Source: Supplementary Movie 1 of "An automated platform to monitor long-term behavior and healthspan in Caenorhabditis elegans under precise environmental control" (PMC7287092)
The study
The authors built an automated microfluidic system that houses C. elegans singly, controls temperature and food, and repeatedly films each animal to follow its behaviour and survival.

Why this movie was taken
It is an example of one wild-type (N2) hermaphrodite-strain worm followed from the L4 larval stage to the end of its life. The worm is alone in a circular chamber 1.5 mm across, in liquid with E. coli HB101 as food, supplied by continuous flow with a brief stronger pulse every hour. It was kept at 20 °C and OD600 10 from L4 to Day 1 adult, then at 25 °C and OD600 5 from Day 2. The compound C22 prevents viable progeny. Images are monochrome under red light, with no fluorescent marker. Short clips (recorded for 10 s at 14 frames per second) from successive ages are joined and shown at twice the speed; many frames are repeats. A label at the bottom gives the stage or day of adulthood. No scale bar.

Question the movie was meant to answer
What do the worm's movement, posture and appearance look like at each age in the chamber?

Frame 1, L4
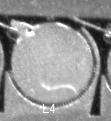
The system is a single *C. elegans* whose nervous system, muscle and cuticle will be followed as they age. From other work, cholinergic motor neurons contract the body-wall muscle on one side while GABAergic neurons relax the opposite side. Stretch feedback passes each bend along the body, and the pressurised, cuticle-covered body turns these bends into crawling or swimming. The pharynx pumps in *E. coli* and the intestine digests it, fuelling growth, movement and egg production. Because C22 prevents viable progeny, the original animal can be followed without its offspring crowding the chamber. The movie asks how posture, movement and appearance change with age; the move to 25 °C at Day 2 should speed ageing.

At L4, the last larval stage, the worm is slender, and against the 1.5 mm chamber its curved body measures roughly 0.7 mm, as expected before adult growth. It holds a shallow S with opposite bends along its length, so muscle on the two sides is probably contracting in different body regions, the pattern used for undulation. One end tapers finely and is probably the tail. The body scatters light evenly, but internal organs are not resolved. One still cannot show whether the worm is moving; later frames must establish its speed and gait.

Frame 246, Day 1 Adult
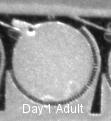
At L4 the worm is strongly active: it travels around the chamber wall, covering about 250° of a lap within one clip. Its centre moves along a path of roughly 2.5 mm, so its mean speed is about 0.25 mm/s. Its body passes through a C, a deep double bend and an S, so the motor circuit is generating alternating bends that drive real travel, settling the earlier question about movement. The frames are too far apart to count the bend rate.

By Day 1, the final moult to adulthood should be complete, but the worm is hard to see. Two faint curved patches beside the wall are probably parts of one body, with the rest blending into the bacterial suspension or wall. Both stay in the same place throughout the clip, yet they bend slowly: one arch flattens toward the wall and the outer tip shifts, each by about 0.1 mm. Body-wall muscle is therefore active while the animal stays put. Well-fed worms often dwell and turn locally on dense food, which is more likely than early decline. Adult growth cannot be measured here.

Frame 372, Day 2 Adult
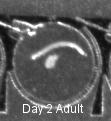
The Day 2 worm is now a full-sized, vigorous adult whose motor circuit bends the whole body deeply and moves it around the chamber. It folds into an almost closed loop, opens into a hook, reaches the wall by the inlet, then crosses into a broad arch. The tight loop resembles an omega turn, used for reorientation, but could be a deep swimming bend. One stretch shows little change, either a brief pause or repeated frames.

The worm's length is now about 1.1 mm, versus roughly 0.7 mm at L4, consistent with adult growth of the intestine, hypodermis and gonad without new body-wall muscle cells.

The compact clump shifts and turns around the time the worm contacts it, so the worm probably pushes it. It may be aggregated bacteria, dead embryos or both.

The clearer medium fits the halved food density. Dense bacteria probably hid much of the Day 1 body, whose slow local bending in one place contrasts with this travel.

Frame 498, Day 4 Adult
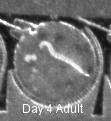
The Day 3 worm is dwelling: its body-wall muscles hold a standing S-shaped posture while the animal stays put. One end wraps around the clump and the other reaches the wall. The wall-side half sways sideways by about 0.05–0.08 mm, the sway fading toward the clump, and late in the clip the wall-side tip flexes upward. The motor circuit is therefore still active, but the bends keep their places along the body and no wave carries it forward. The shorter bends resemble a crawling posture more than Day 2's broad arch. From other work, worms slow and dwell on dense food, so local feeding is a plausible cause; an hourly quiet bout or egg laying could look similar. The head cannot be identified securely.

By Day 4 the worm lies across the open chamber, sharply hooked at one end and extended toward a fine tip. It has moved between recordings, so the Day 3 dwelling did not keep it in one place, although one frame gives no speed. Length remains about 1.1 mm, with no clear growth since Day 2. The cloudier, patchy medium probably reflects bacteria, and the clump's smaller, two-lobed form suggests breakage or replacement.

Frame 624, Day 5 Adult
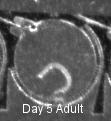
The Day 4 worm is dwelling again: its body-wall muscles hold the trunk and hooked end almost fixed while the fine, tapered tip sweeps sideways, bends, and straightens again. The motor circuit can therefore still drive local bending, but no wave carries the animal forward. From other work, head and neck muscles keep making exploratory movements while a worm feeds in place, so this tip is probably the head, although the ends remain unresolved. The worm relocated between clips but does not travel here. Cloudy, probably bacteria-rich medium makes food-induced dwelling plausible, though quiescence or reduced drive with age could contribute.

By Day 5 the worm has relocated and bends into one broad arch in clearer medium. Its muscles still sustain deep bending, but one frame gives no speed. Length remains about 1.1 mm. The two-lobed clump is gone from its former place, probably moved or flushed away.

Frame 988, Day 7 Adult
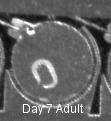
The worm's motor circuit and muscles can still drive whole-body movement on Day 6, between two days of mostly local bending. On Day 5 one end straightens to the wall and curls back twice, while near the opposite end a new bend forms and moves inward by about 0.15 mm. Bending waves are thus being started, but slowly, and the body's centre ends only about 0.1 mm from where it began.

On Day 6 the worm swims vigorously. Its body switches between broad S and C shapes within about half a second and sweeps right round the chamber, the centre covering about 1 mm and finishing on the inlet side, with a slower stretch in mid-clip. That recovery makes the Day 3–4 stillness more likely a dwelling or quiescent state than lasting muscle failure, although the path is still well under half of the L4 one.

On Day 7 an S loses its second bend and the free end curls round into an almost closed loop, while the arched region shifts only about 0.15 mm. This is either an omega-like turn or a deep local bend. Length on Day 6 is about 1.25 mm against 1.1 mm on Day 2, so the adult has kept growing and shows no shrinkage. From other work, muscle and neuromuscular decline begin around midlife; sparse frames cannot give bend frequency.

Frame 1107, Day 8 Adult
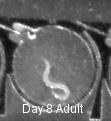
The Day 8 worm still steers one end into a deep, active bend, but no wave along its trunk explains how the body moves. One end goes from nearly straight into a tight hook early in the clip, and the hook then widens into a loop, so local muscle on one side is clearly contracting. Meanwhile the whole body shifts steadily by about 0.35 mm, roughly 0.03 mm/s, and the finely tapered opposite tip shifts by about 0.25 mm.

A crawling worm slides through bends that stay in place. Here the trunk bends move across the chamber with the body and hardly change their place along it, after a small shift early on. The displacement is therefore probably partly or mostly passive, carried by the flow, or pulled and pushed by the flexing end with much slipping. The hooked end is probably the head, since its movement leads and the fine tip trails, but the ends remain unresolved.

Progress is far slower than at L4 and Day 6, fitting age-related slowing, but food, behavioural state and the turn itself could also slow it. The body remains about 1.1–1.2 mm long, smoothly curved and without obvious shrinkage or a limp region.

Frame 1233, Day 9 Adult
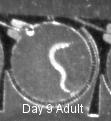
By Day 9 the worm is dwelling again: its body-wall muscles hold the trunk and hooked end almost still while one end explores. That end swings about 0.25 mm sideways over the first two-thirds of the clip, reaching pale material beside the wall. The bend behind it then relaxes and a shallow opposite bend forms near the tip. The motor circuit can therefore still reverse local bending, but the new bend does not spread through the trunk to produce travel.

The moving end is blunter than the motionless end, which finishes in a hair-fine tip, so it is probably the head, foraging on bacteria or debris. From other work, local foraging often outlasts sustained travel in ageing worms; food-induced dwelling could look the same.

Length remains about 1.2 mm, without obvious wasting. The body scatters more light than on Day 8. Bacterial build-up or tissue change is possible, but focus or illumination could also explain it.

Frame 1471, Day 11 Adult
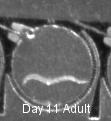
The worm narrows from local exploration to apparent stillness. On Day 10 its body-wall muscles hold a standing S while one end uncurls and swings by about 0.2 mm. The bend behind it sharpens and shifts by about 0.07 mm, while the hooked opposite end stays put. Motor output thus reaches the neighbouring trunk but does not propagate into travel.

By Day 11 the animal lies nearly straight across the chamber in shallow bends, with no clear movement during the clip. It may be quiescent, weakened by neuromuscular ageing or dead; stillness alone cannot establish death. Its new position shows displacement since Day 10, but hourly flow could have carried it.

A small bright bump appears near mid-body on the outside of a sharp bend. The vulva lies about there, so this may be age-related vulval protrusion, known from other work, though stuck debris is possible. The body scatters less light than on Day 9, arguing against progressive tissue change behind that earlier brightening. Length remains about 1.2 mm.

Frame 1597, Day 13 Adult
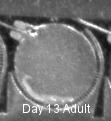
By Day 12 the worm is probably being carried rather than crawling. Its body-wall muscles hold one nearly fixed, L-shaped posture with a kinked end while the whole body drifts sideways by roughly 0.25 mm, slowing as its lower bend nears the wall. In crawling, bends would travel backward along the body; here they move with it and no wave passes. Slow flow fits best. This strengthens the suspicion of Day 11 that displacement no longer shows propulsion. The animal may be quiescent, too weak to move or dead; held shape alone cannot decide, since dead worms can also stay stiff.

By Day 13 it lies along the wall with one end hooked. This new curvature could come from residual muscle activity, or from flow and wall contact bending a slack body. The medium is cloudier, and wall debris blends with part of the body, so wasting cannot be judged. The bright mid-body bump does not clearly recur on Day 12, weakening the vulval reading, though body rotation could hide it.

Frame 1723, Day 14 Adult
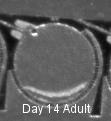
The worm shows no motor output during the Day 13 clip. Its hooked tip and the trunk along the wall both hold their places, moving by no more than about 0.01 mm, with no flexing of the hook and no wave. The hook is therefore a held shape, kept by muscle tone, by stiffness or by contact with the wall. The end that swept on Day 10 gave the last convincing muscle activity. From other work, ageing worms lose sustained travel before small head movements (PMC5770877), so one still clip fits weakness or quiescence as well as death. The shape has nevertheless changed between Days 12 and 13, which could mean movement between recordings, although flow could also press a slack body into the curve of the wall.

By Day 14 the hook has straightened into one smooth arch that roughly follows the wall. Muscle relaxation, active repositioning or flow could each explain this, and one frame cannot show whether the worm moves. In the clearer medium the body is about 1.2 mm long, without obvious shortening.

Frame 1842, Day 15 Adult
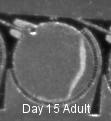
The worm is nearly motionless through most of the Day 14 clip, with no bending wave and no propulsion. Late in the clip the arched body creeps toward the chamber centre, by about 0.03 mm at one end and hardly at all at the other. It keeps its curvature, so a slow flow nudge, focus change or faint muscle contraction cannot be told apart. The sweeping end on Day 10 is therefore still the last convincing sign of motor output. From other work, very old worms can lie still for long periods yet move when touched, so this could be advanced neuromuscular decline, quiescence or death.

By Day 15 the body lies between two parts of the wall, one half nearly straight and joined to the other by a single blunt bend. The worm was reshaped as well as moved, so residual muscle activity is possible, but hourly flow pulses pressing a slack body against the wall could do the same. Visible length is about 1.15–1.2 mm; with both ends near the wall, this does not establish shrinkage.

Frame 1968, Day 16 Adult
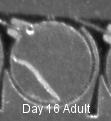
The worm gives no sign of motor output during the Day 15 clip: its single blunt bend and both ends stay where they were, with no local flexing and no wave along the body. A live but very weak or quiescent animal and a dead one would look the same here.

By Day 16 the mid-body lies about 0.8 mm away, across the chamber, and the blunt bend has been replaced by a shallow S with a small kink at the wall-side end. Because opposite bends need muscle to shorten on alternate sides, this posture may reflect residual contraction, but hourly flow pulses could also carry and reshape a slack body lodged between two parts of the wall. Movement within the Day 16 clip would separate these.

The body is still about 1.2 mm long and not clearly thinner, so gross shrinkage is not evident. The kinked end looks brighter, possibly from packed bacteria or changed tissue, but wall glare in this sharper image is as likely.

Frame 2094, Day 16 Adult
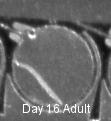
The worm shows no motor output during the Day 16 clip: its shallow S, wall-side kink and opposite tip all keep the same position relative to the chamber. The slight shift is of the whole view, so it is neither crawling nor drift. Last note's suggestion that the S reflects residual contraction therefore gains no support. Passive reshaping by flow now seems at least as likely, and contact near both ends could explain why continuous flow does not move the body.

The end that swept on Day 10 remains the last convincing muscle activity, so the worm may be dead or close to it. Deep quiescence or weakness cannot be excluded, because pharyngeal pumping is not resolved and the worm is not prodded. From other work, body-wall muscle can contract and briefly shorten a worm around death, although not in every animal dying of old age (PMC5863043); no shortening is seen here. The outline stays smooth and about 1.2 mm long, so the cuticle still holds its form, without visible rupture or collapse.

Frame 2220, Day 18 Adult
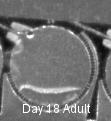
The worm is alive on Day 17, with its motor circuit and body-wall muscle still producing directed bending near one end. That end starts nearly straight beyond a sharp bend. Over the clip it gradually curls the opposite way, its tip region rising by about 0.1 mm, mostly in the first half, while the bend behind it moves roughly 0.1 mm toward the trunk. The trunk and the far, tapered end also rock back and forth by about 0.05 mm, passing through more than one cycle. This rocking could be weak muscle activity in the trunk or the pull of the flexing end. Flow carrying the body would not reverse one end's curvature, so a weak bend that starts at the blunter end, probably the head, and hardly spreads fits better. From other work, head or tail movement outlasts travel in very old worms (PMC5770877).

The stillness around Day 16 was therefore quiescence or weakness, not death.

By Day 18 the tapered end has apparently swapped sides and the opposite end is kinked. The worm may have turned itself, or flow may have turned it; one frame cannot show movement. It remains about 1.1–1.2 mm long. Pale material near the inlet is probably accumulated bacteria or debris.

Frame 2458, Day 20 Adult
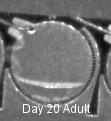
The worm is still alive on Day 18, with its remaining motor output concentrated near the kinked end. Over the clip the tip of that end stays almost anchored beside the wall while the bend behind it rises by roughly 0.08 mm. The opposite, tapered end tilts the other way by up to 0.05 mm, probably moved passively by this flexing. Flow would tend to carry or swing the body without deepening one bend, so contraction of body-wall muscle near the kinked end, probably the head, fits better. No wave travels along the trunk, so the bend produces no propulsion.

On Day 19 the body lies partly along the wall with a blunt mid-body bend, and its motor output has nearly gone. In the first second the fine tip on the inlet side kinks away from the wall by about 0.03 mm, and it has relaxed again by about 2.5 seconds. The trunk behind it stirs by only 0.01–0.02 mm. The rest of the clip is still. This is probably one last weak twitch of muscle near that end.

By Day 20 the worm is a shallow, nearly straight arch about 0.13 mm further from the wall. Muscle relaxation, residual movement or flow could explain the change, and one frame cannot show life. Its visible length is about 1.2 mm, against roughly 1.1 mm on Days 18–19, which fits relaxing muscle, although one end was hard to see against the wall on Day 19.

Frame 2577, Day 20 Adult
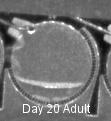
The worm shows no motor output during the Day 20 clip. Its shallow arch and both tips stay in place, with no local flexing at either end and no wave along the trunk. Unlike on Days 17–19, not even one end bends, so the small tip twitch on Day 19 remains the last sign of muscle activity. The nearly straight posture fits body-wall muscle with little active tone on either side, although a resting live worm can also lie this way.

Death is plausible: from other work, many wild-type worms kept at 25 °C have died by this age. But this animal moved again after its Day 16 stillness, so one motionless 10 s clip cannot separate death from deep quiescence or extreme weakness. Lasting stillness across later recordings would be stronger evidence. The smooth outline, about 1.2 mm long, suggests that the cuticle keeps its form, with no visible rupture or collapse.

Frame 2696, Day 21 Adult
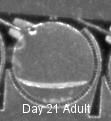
The worm shows no motor output during the Day 21 clip: both tips and the trunk keep their positions, with no local flexing and no wave. It also lies almost where it did on Day 20. Earlier still clips were followed by the body being moved or reshaped by the next day, so two successive days in nearly one place make death more likely.

The arch is not identical, however. Relative to the chamber, the end on the side away from the inlet sits roughly 0.04 mm higher, while the inlet-side end has hardly moved. Hourly flow pulses could bend a slack body this much, as could slight residual contraction between recordings. Deep quiescence therefore remains possible.

The visible body is now about 1.3 mm long, against roughly 1.1 mm on Days 18–19. From other work, worms gradually shrink and then suddenly expand at death (PMC9524676), so this lengthening fits death between Days 19 and 21; sharper focus may also expose more of the tips. The outline is smooth and unbroken, so the cuticle apparently keeps its form. From other work, the tough cuticle can preserve a worm's outline for some time after death, so this integrity does not indicate life.

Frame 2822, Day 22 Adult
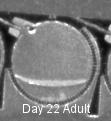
The worm again shows no motor output: throughout the Day 22 clip both tips and the trunk hold their places, with no local flexing and no wave. It has now kept nearly the same arch in nearly the same place for three successive days, whereas the stillness around Day 16 was followed by bending on Day 17. Death is now the most likely reading. Its time is uncertain, since the tip twitch on Day 19 is the last visible muscle activity and deep quiescence is not strictly excluded.

Relative to the chamber, the inlet-side half lies only about 0.03–0.04 mm from its Day 21 position, while the opposite tip has hardly moved. The pale material beside the inlet has disappeared, so flow has probably swept it away, and the same flow could nudge a slack body. With both ends near the wall, the body may be lightly wedged, which would help keep it in place. It remains about 1.3 mm long and unbroken, so the cuticle still holds its form, without visible collapse.

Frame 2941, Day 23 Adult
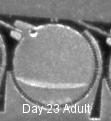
The worm shows no motor output during the Day 23 clip: both tips and the trunk hold their places, with no local flexing and no wave. Relative to the chamber, the arch matches Day 22 to within about 0.02 mm, because the larger shift belongs to the whole view. This fourth successive day in nearly one place and posture strengthens the reading of death, probably after Day 19, though the worm is never prodded, so deep quiescence is not strictly excluded.

The pale, probably bacterial material along the wall has flattened and shifted since Day 22 while the body stayed put, so flow still seems able to rearrange loose matter but not this body, perhaps because its ends touch the wall. The body scatters less light and its edges are softer, but the chamber is blurred too, so tissue breakdown cannot be inferred. The outline remains about 1.3 mm long, smooth and unbroken, so the cuticle apparently still holds its form.

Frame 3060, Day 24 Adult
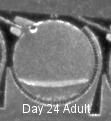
The worm shows no motor output during the Day 24 clip: both tips and the trunk stay fixed, with no local flexing and no wave. Since Day 23, however, the inlet-side end has dropped about 0.07 mm away from the inlet relative to the chamber and the mid-body about 0.04 mm, while the opposite tip has hardly moved. The arch keeps nearly the same curvature, so the body pivoted stiffly about its far end. Muscle contraction would more likely change a bend, so an hourly flow pulse pushing the inlet-side half fits better.

The inlet-side end is evidently free to slip, so any wedging is at the far end only. Death remains the most likely reading, with no flexing since the tip twitch on Day 19, although deep quiescence is not strictly excluded. The body's edges are crisp again, supporting blur rather than tissue breakdown on Day 23, and the unbroken outline, still roughly 1.3 mm long, shows no visible collapse.

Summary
The worm's motor neurons activate body-wall muscle on alternating sides, and the pressurised, cuticle-covered body turns those bends into travel, fuelled by bacterial food. At L4 it was slender, about 0.7 mm long, and travelled about 250° of a lap in one clip, at roughly 0.25 mm/s. By Day 2 it was about 1.1 mm long and bent deeply across the chamber. It dwelt on Days 3–4, bent locally on Day 5 and swam vigorously again on Day 6, the last clear self-propelled travel. On Day 8 one end curled into a deep hook while the body shifted without a trunk wave, so that displacement may be largely passive. On Days 9–10 mainly one end, probably the head, explored. From Day 11 stillness dominated, broken by weak bending at one end on Days 17 and 18 and a small tip twitch on Day 19. From Day 20 to Day 24 no muscle activity was visible and the body kept nearly one arch, so the worm probably died after Day 19. The most likely cause of the narrowing is neuromuscular ageing, though quiescence and feeding state also shape activity.

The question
The movie answers this partly. Movement goes from vigorous travel (L4, Day 2), through dwelling and one more vigorous swim (Days 3–7), to bending mainly at one end (Days 8–10), then mostly stillness with rare flexing (Days 11–19) and none (Days 20–24). Posture goes from deep, changing bends, such as the Day 7 near-loop, to held shapes and finally the shallow arch shared by Days 20 and 24. The body lengthens and thickens after L4, reaching about 1.2 mm by Day 6. It measures about 1.1 mm on Days 18–19 and 1.3 mm by Day 21, and stays smooth without obvious wasting. Day 1 is nearly hidden by the medium, though slow bending in one place can be followed. Internal organs, pharyngeal pumping and bend rate are unresolved, and one worm filmed briefly cannot give typical ages or an exact death time.

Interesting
1. The worm showed no clear muscle activity on Days 11–16, yet bent on Days 17 and 18. Stillness in old age may therefore include reversible quiescence, not just weakness or death. I am fairly confident of the recovery but not of its cause. Mechanical or blue-light stimulation, with pumping imaged, would test responsiveness.

2. One end, probably the head, kept bending after trunk waves had failed, the pattern known for frail worms (PMC5770877). Head circuits or muscles may age more slowly, or signals may fail to spread backward. I am moderately confident of the pattern; head identity is uncertain. Calcium imaging of motor neurons and muscle, plus optogenetic activation of trunk muscle, could locate the failure.

3. On Day 12 the body drifted 0.25 mm while holding its shape, and by Day 24 it had pivoted since Day 23. A second wild-type worm filmed at the same food level also lay still within its late clips yet in different places from day to day. Old worms' displacement may thus be passive and overstate healthspan. I am moderately confident. Filming through pulses, with flow on and off and with killed worms as controls, would separate passive displacement from propulsion.

4. The body apparently lengthened by about 15% between Days 18–19 and Day 21, as movement ceased. Other work describes shrinkage followed by sudden expansion at death (PMC9524676), and a transient death contraction of body-wall muscle in some worms dying of old age (PMC5863043). I am only moderately confident, because focus and wall contact affect the visible tips. Frequent sharp imaging of length through the last days, with a death marker, would test it.

